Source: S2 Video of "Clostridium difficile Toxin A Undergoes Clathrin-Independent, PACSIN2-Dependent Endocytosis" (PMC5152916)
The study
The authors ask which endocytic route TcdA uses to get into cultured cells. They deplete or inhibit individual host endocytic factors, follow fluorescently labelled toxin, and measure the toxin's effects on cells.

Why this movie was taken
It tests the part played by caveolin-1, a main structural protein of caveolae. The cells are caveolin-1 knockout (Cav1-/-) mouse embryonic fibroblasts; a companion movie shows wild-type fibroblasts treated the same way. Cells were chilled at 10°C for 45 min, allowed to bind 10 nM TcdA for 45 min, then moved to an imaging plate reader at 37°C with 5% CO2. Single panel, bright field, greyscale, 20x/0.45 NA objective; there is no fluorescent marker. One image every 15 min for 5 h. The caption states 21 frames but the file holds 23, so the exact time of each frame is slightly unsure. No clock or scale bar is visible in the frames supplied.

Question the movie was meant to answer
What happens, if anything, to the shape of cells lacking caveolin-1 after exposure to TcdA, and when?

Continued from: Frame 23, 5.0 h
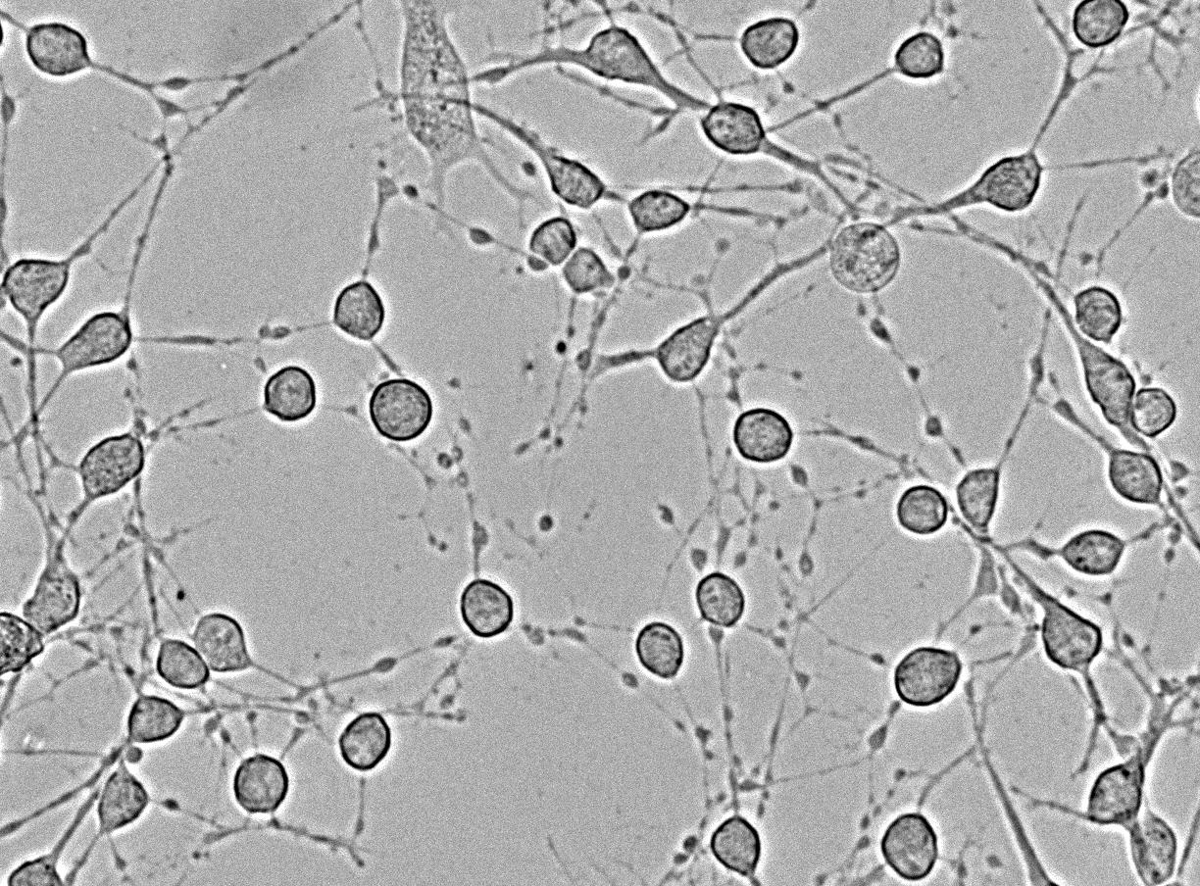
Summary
Fibroblasts stay flat because Rho-family GTPases sustain actin, tension and adhesions. From other work, endocytosed TcdA delivers a glucosyltransferase to the cytosol that inactivates them, so rounding is a delayed readout of entry. Neither toxin nor GTPase activity is visible here.

Until about 0.9 h, most Cav1-/- cells stayed spread and motile, closing about a third of one gap's area; early shape changes were mixed and several reversed. At 1.4-1.6 h that gap reopened to at least its starting size and a few cells drew into branched bodies, probably as actin sheets failed between surviving adhesions. By 2.3 h this was spreading, and between 2.5 and 3.4 h many arms thinned and beaded while a smaller group of bodies rounded. Slower cells held broad sheets longer, then often collapsed within one or two frames (3.6-4.5 h). By 5.0 h nearly every cell was rounded or a compact body on tethers; the last flat cell had lost much of its lower sheet but kept a thin body. Some cells changed shape transiently along the way, but sustained respreading was not evident and most outlines stayed intact.

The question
Cells lacking caveolin-1 do retract and round: sustained retraction begins around 1.4-1.6 h, is widespread by 2.3-3.4 h, and is nearly complete by 4.3-5.0 h. The 0.0, 2.3, 3.4 and 5.0 h frames show this best. The movie answers the shape question clearly, with an uncertainty of roughly 10% in times because the frame count and caption disagree.

Loss of caveolin-1 did not slow the response in this pair of films. The companion wild-type film also holds 23 frames; on the same time scale, an approximate count of compact bodies reaches half its final level around 3.4-3.9 h there, against about 2.7 h here, and at 3.0 h most wild-type cells were still spread. Caveolin-1 is therefore probably not needed for TcdA entry or rounding. This agrees with work on the related toxin B in HeLa cells, where dominant-negative caveolin-1 gave no protection [PMC2871790]. The apparently earlier collapse without caveolin-1 should not be over-read: it rests on one field each, and the knockout cells were broader and flatter from the start. More clathrin-independent uptake is one possible cause, since one such route, CLIC/GEEC, is about doubled in Cav1-/- fibroblasts [PMC3979662], but nothing here shows that TcdA uses it. Without untreated cells, stress is not formally excluded.

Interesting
1. Retracting arms become strings of beads (clearest at 3.0-5.0 h), many persisting for hours. Membrane tension may pearl tubes that have lost cortical actin while microtubules or adhesions keep them in place; raised tension does make retraction fibres bulge, mostly at branch points, though those bulges fade within minutes [PMC11900186]. The beading is clear; the mechanism is a moderate-confidence guess. Imaging actin, microtubules and paxillin, with or without nocodazole, would test it.

2. Neighbours collapse hours apart, yet late sheets often fail within one or two frames. The slowest cell is the one that was compact and granular just after the chill, so it may have bound less toxin. Uneven toxin uptake plus a threshold of GTPase loss could explain the pattern. Asynchrony is certain; a threshold and the dose idea are tentative. Labelled toxin with a Rac or Rho activity sensor, imaged every minute across doses, would separate delivery from response.

3. One granular cell right of centre rounds by 3.0 h into a body larger than its neighbours, and its dark rim then pales, most clearly at 4.3-5.0 h, with no obvious increase in diameter. That argues against marked swelling; a weakened outline before death, a different cell state, or focus could explain it, with low confidence. A z-stack, a volume marker and a membrane-impermeant dye would distinguish these.

